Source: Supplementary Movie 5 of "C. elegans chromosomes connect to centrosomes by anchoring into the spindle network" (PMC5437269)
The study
The authors combine electron tomography of whole spindles, live imaging and modelling to study how spindle microtubules are arranged, where they originate and how they behave.

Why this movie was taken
It appears to be the FRAP experiment, in which a stripe about 2 µm wide, close to the chromosomes, is bleached in metaphase. One embryo, one panel, greyscale, spinning-disc confocal. The caption lists histone::GFP (chromosomes) and γ-tubulin::GFP (normally centrosomes; faint spindle signal is also visible, so the tubulin label may be misnamed). Stated exposure 100 ms, 2 frames per second; no clock or scale bar visible. Unsure: the published captions of Movies 4 and 5 seem swapped. The caption under number 5 describes laser microsurgery (γ-tubulin::GFP, one frame every 5 s), but the main text cites Movie 5 for FRAP, and the labelled chromosomes fit FRAP. Bleaching time and bleached side are not given.

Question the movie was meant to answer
What happens to the fluorescence and position of a bleached spindle region over time, relative to the chromosomes?

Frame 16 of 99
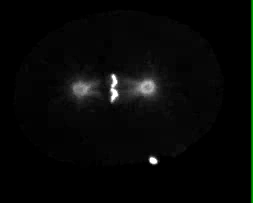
This is a one-cell C. elegans embryo in its first mitosis. Two centrosomes nucleate microtubules, some reaching into the cytoplasm as asters and others toward the chromosomes. Worm chromosomes are holocentric, so kinetochores along their length can engage these microtubules. Spindle microtubules turn over quickly, their tubulin exchanging with a soluble pool, and in some spindles the lattice also flows poleward. Bleaching a stripe separates the two: turnover refills it in place, whereas flow carries it toward the pole.

The embryo is in metaphase. Histone::GFP shows the chromosomes condensed into a narrow plate, seen edge-on midway between the poles, with no separation of sisters. The bright histone body at the embryo's edge is probably a polar body. The centrosomes have dimmer centres, clearest in one, and signal fans from them toward the plate. That fan suggests labelled microtubules, and so perhaps a tubulin reporter, although γ-tubulin on the spindle is not excluded.

The half-spindles already differ: one keeps faint signal almost to the chromosomes, while the other drops to near background in a gap roughly 2 µm wide beside them, judging by typical embryo length. This is probably the fresh bleach. The footage before this moment, apparently of the same embryo, catches only the intact half-spindle, so a pre-existing asymmetry can't be excluded yet.

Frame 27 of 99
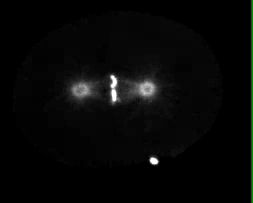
The spindle holds a metaphase steady state while the dark stretch beside the chromosomes begins to refill. At 2 frames per second this is about 5.5 s. Neither pole-to-pole distance nor the plate's midway position changes noticeably, so the forces on the chromosomes stay balanced and anaphase has not begun.

Above cytoplasmic background, the darkest part of the gap rises from just under 40% to about half the brightness of the matching zone in the other half-spindle. It keeps its place, while the fan's two bright prongs on its pole side blur and shorten slightly. Tubulin exchange along or at the ends of microtubules could refill the gap and blur its edge this way. Poleward flow with new growth at kinetochores would instead leave a brightening band against the plate, and none stands out, though 5 s is too short to exclude slow flow.

One small histone body near the middle of the plate swings toward the pole of the dark half-spindle, standing clear of the line at about 2.5–3.5 s, and rejoins it by the end of the interval. The plate is then thinner and less zigzag. This is probably one chromosome being moved or turned by its kinetochore microtubules.

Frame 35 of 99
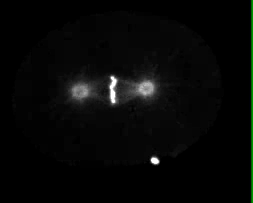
Microtubule turnover is probably refilling the dark half-spindle, and about 9.5 s in, nearly a third of the missing signal is back. The darkest zone now has a little over half the brightness of its counterpart on the other side. Faint signal extends toward the chromosomes, most clearly as a thin strand along one margin of the spindle, while the zone beside the middle of the plate stays darkest. The gap brightens over its whole width at once rather than closing from the pole side, which fits exchange of tubulin, or microtubules that grow right through it. The dark zone has not visibly moved poleward, and no bright band has formed at the plate. However, flow of 1–2 µm/min, as in some other spindles, would shift it only about 0.2–0.3 µm, so slow flow remains possible.

Pole spacing and plate position hold, so the embryo is still in metaphase. The spindle tilts by one to two degrees, probably from small imbalances in astral pulling on the two centrosomes. The plate's two segments join, but it kinks again, so the earlier straightening was a fluctuation rather than progressive alignment.

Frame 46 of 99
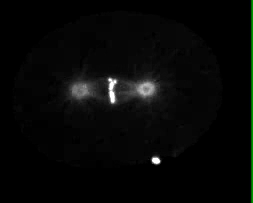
The embryo is still in metaphase, and its clearest change is at one end of the plate. There, a small histone body moves off its neighbours toward the pole of the dark half-spindle, leaving a narrow gap at about 12–14 s. By the end of the interval it touches the plate again, and a second knob points the other way, so the end is forked. This is probably one or two chromosomes shifting or rotating as their kinetochore microtubules grow and shrink unevenly. Local sister separation could look similar, but the rest of the plate stays in line and pole spacing is unchanged, so anaphase is not evident.

About 15 s in, turnover has probably restored close to 40% of the missing signal. Recovery is uneven: the dark half-spindle's margins reach about 70% of the other side's brightness, whereas beside the middle of the plate the figure is only about half. The dark zone keeps its place. Flow at 1–2 µm/min would have moved it 0.25–0.5 µm, still hard to resolve at such a soft edge. This side's centrosome dims by about a tenth while the other hardly changes, perhaps from slight defocus, which could hide some recovery.

The spindle rotates back by one to two degrees, so the earlier tilt was rocking rather than sustained turning.

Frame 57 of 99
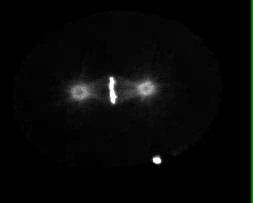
The plate regains its single line during metaphase: the forked histone bodies at one end draw together within about 2–4 s and then stay in line. This fits kinetochore microtubules moving or turning one chromosome back into alignment, and it weakens local sister separation as an explanation. A small change in viewing angle could also overlap the two bodies. Pole spacing and the plate's midway position hold, so anaphase is still not evident.

By about 20.5 s in total, the dark half-spindle has probably recovered further. Faint signal now extends along its margins toward the plate and the contrast with the other side is smaller, although the zone against the chromosomes remains darkest. Its centrosome has its dim centre back, so refocusing may account for some of this. Recovery without an obvious poleward shift favours turnover, but flow of 1–2 µm/min would amount to only 0.35–0.7 µm.

The spindle tilts again by two to three degrees, so its rocking continues, probably from fluctuating astral forces.

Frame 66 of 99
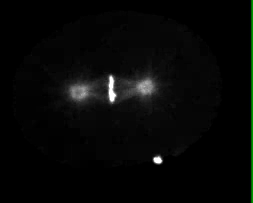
Microtubule turnover has probably refilled much of the dark half-spindle by about 25 s in total. Faint strands now run from its centrosome along both margins almost to the plate, so its fan looks more like the opposite one, although the zone beside the middle of the plate is still dim. Signal returns where it was missing, with no dark stripe visibly moving toward the pole and no bright band growing from the chromosomes. This favours exchange and regrowth, but flow of 1–2 µm/min would still amount to only 0.4–0.8 µm, hard to see at such a diffuse edge.

Pole spacing is unchanged and the plate stays midway, so metaphase continues. A small histone bulge near one end of the plate becomes more distinct within about 1 s and persists, pointing toward the brighter half-spindle. With no partner moving the other way, it is probably one chromosome shifting or turning, not sister separation. Both centrosomes' dim centres become less distinct, perhaps from a focus change, which could also affect the apparent recovery.

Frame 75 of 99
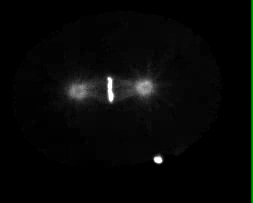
Microtubule turnover has probably restored about 70% of the missing signal by about 29.5 s in total. The bleached half-spindle's margins now nearly match the other side, but beside the middle of the plate it has only about 70% of its partner's brightness, so that patch still looks dim. Flow of 1–2 µm/min should have moved the gap 0.5–1 µm by now. Because the dimmest zone is still next to the chromosomes and no bright band separates them, the faster end of that range looks less likely, while slower flow could still hide in the diffuse signal.

The whole spindle slides about 0.3 µm toward the bleached half's pole, chromosomes and both centrosomes together, while the embryo's outline stays put. This is probably astral pulling that is stronger at that end. Pole spacing and the plate's midway position hold, so metaphase continues.

The histone bulge shrinks over about 3 s and merges into a straighter plate. That again fits kinetochore microtubules realigning one chromosome rather than sister separation, though rotation out of view could look similar. The spindle tilts back by one to two degrees, continuing its rocking.

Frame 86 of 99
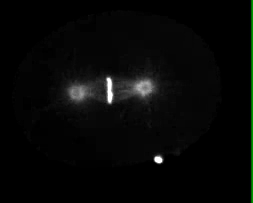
Microtubule turnover is probably still refilling the bleached half-spindle at about 35 s in total, though more slowly than at first. The dark zone now has about 86% of its counterpart's brightness; the margins match the other side, and beside the middle of the plate it has a little over 70%. A slowing gain fits labelled tubulin approaching exchange equilibrium, but no plateau is evident yet. The lag beside the middle could reflect slower-exchanging or sparser microtubules, and the signal is too weak to choose. Flow of 1–2 µm/min would by now total 0.6–1.2 µm, yet no dark band has visibly moved poleward and no bright one separates it from the plate. That further weakens the faster end, but not slow flow.

In the opposite half-spindle, a few strands converging on the centrosome become more distinct, probably microtubules or bundles coming into focus. Pole spacing and the midway plate hold, so metaphase continues. The plate keeps one line with small, shifting kinks, and the spindle tilts by one to two degrees.

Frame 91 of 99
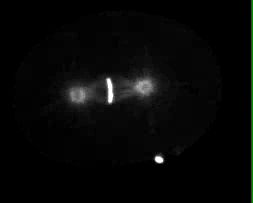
Astral forces probably swing one pole sideways while the spindle stays in metaphase. The bleached half-spindle's centrosome shifts across the spindle axis by roughly half a micron (judging by typical embryo length) within 2.5 s, mostly in the first half of this interval, while the other moves far less. The spindle therefore turns by two to three degrees, and the plate leans slightly the same way, as expected if kinetochore microtubules keep it coupled to both poles. In this embryo type, strong rocking usually starts around anaphase onset and shows best in the posterior centrosome (PMC5071606). Here, however, pole spacing is unchanged, and earlier swings were as large.

The small kink in the plate smooths into a single, gently bowed line, probably through minor chromosome adjustments. Sisters remain together.

The bleached half shows no clear gain over these 2.5 s, at about 37.5 s in total, but at its recent slow rate none would be measurable in so short a time. Haze still reaches the plate along the margins, while the zone beside its middle remains dim and in place. Turnover in place still explains this best, with slow flow unresolved.

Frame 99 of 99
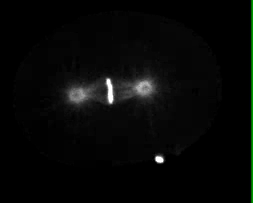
The spindle ends the movie in metaphase, with its bleached half largely but not fully refilled. About 41.5 s in, the dark zone has nearly nine tenths of its counterpart's brightness, close to a match at the margins but only about three quarters beside the middle of the plate. The middle is still brightening, so turnover has slowed without a clear plateau. The sharper look of both fans since the last view is partly image compression. That side's centrosome is no brighter than at the start, so refocusing does not explain the recovery as a whole. The dim zone stays beside the chromosomes. Flow of 1–2 µm/min would by now have carried a 2 µm gap 0.7–1.4 µm poleward and left a refilled band behind it. With none visible, flow near the top of that range is unlikely, and microtubule turnover remains the simplest explanation. Slow flow is still unresolved.

Rocking pauses, then starts to reverse: this time the unbleached half's centrosome drifts across the axis by roughly 0.2 µm, in the last 2 s, probably under astral forces, turning the spindle back by about one degree. The plate flexes slightly but stays a single line midway, and pole spacing changes by only about 1%, so neither sister separation nor anaphase elongation is evident.

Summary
Two centrosomes nucleate microtubules that reach chromosomes lying midway between them. Opposing forces keep this metaphase spindle steady while its microtubules are probably renewed. Times count from frame 16, where one half-spindle already has a dark zone roughly 2 µm wide beside the chromosomes, probably the fresh bleach. Above cytoplasmic background, that zone starts at just under 40% of the brightness of the matching zone in the other half-spindle. It reaches about 55% at 9.5 s, 75% at 25 s and 86% at 35 s, and nearly 90% at the end (41.5 s). Recovery slows but does not clearly stop, and a dim patch remains beside the middle of the plate.

Pole spacing changes by only about 1% between the first and last frames shown. Single chromosomes swing or bulge out and return within seconds, and the plate ends as one gently bowed line. The spindle rocks by a few degrees, probably under astral forces, and the plate follows. Sisters stay together, so anaphase does not begin.

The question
The movie answers most of this. The bleached region regains about 80% of its missing fluorescence, taking the other half-spindle as reference, with half of it back at roughly 20 s. It stays beside the chromosomes: it is dark in frame 16, partly filled in 35, mostly filled in 66 and still brightening slowly in 86 and 99. The gap fills across its whole width at once, with no front advancing from the pole, no dark band moving poleward and no bright band forming at the plate. This favours microtubule turnover over fast flow. Earlier bleaching experiments on this division also detected no microtubule motion, unlike the worm's oocyte meiotic spindle, where bleached stripes near the poles move poleward at about 8.5 µm/min (PMC8225387).

Slow flow remains possible: the dark zone moves less than about 0.2 µm, but recovery blurs its edge, and its pole-side flank recovers last. The frames before frame 16 show only the intact half, so the bleached side has no pre-bleach reference and the half-time is only approximate. If the reporter is γ-tubulin, recovery would instead report exchange of its complexes.

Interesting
1. The bleached half refills along its margins before the middle. Margins reach about 70% of the other side by frame 46 and match it by 86, whereas the middle reaches about 50% and then just over 70%. Microtubules near the middle of the plate may be sparser or exchange more slowly. Confidence is moderate, because focus affects weak signal. Test: repeat FRAP with confirmed β-tubulin::GFP, scoring margin and centre separately against pre-bleach intensity.

2. The whole spindle shifts by 0.7–0.9 µm toward the bleached side's pole between frames 16 and 99, fastest around frames 66–75, and gains a net tilt of about five degrees. The embryo's outline neither shifts nor turns comparably, so this is movement within the cell. That side's centrosome also makes the larger sideways swings, and the polar body, usually at the anterior pole, lies nearer the other end. In this embryo cortical dynein starts to move the spindle posteriorly late in metaphase (PMC5071606), so the bleached half is probably posterior. Confidence is high for the shift and moderate for its cause. Test: track poles against the cortex with a PAR-2 marker, with and without GPR-1/2.

3. The plate goes from a zigzag (frame 16) to a nearly straight line (frame 99), despite three single-chromosome excursions: near the middle (frames 19–25), at one end (frames 38–50) and as a bulge near the other end (frames 58–70). Kinetochore forces may be becoming better balanced before anaphase. Confidence is low to moderate; rotation could mimic this. Test: track chromosomes in 3D through anaphase onset.

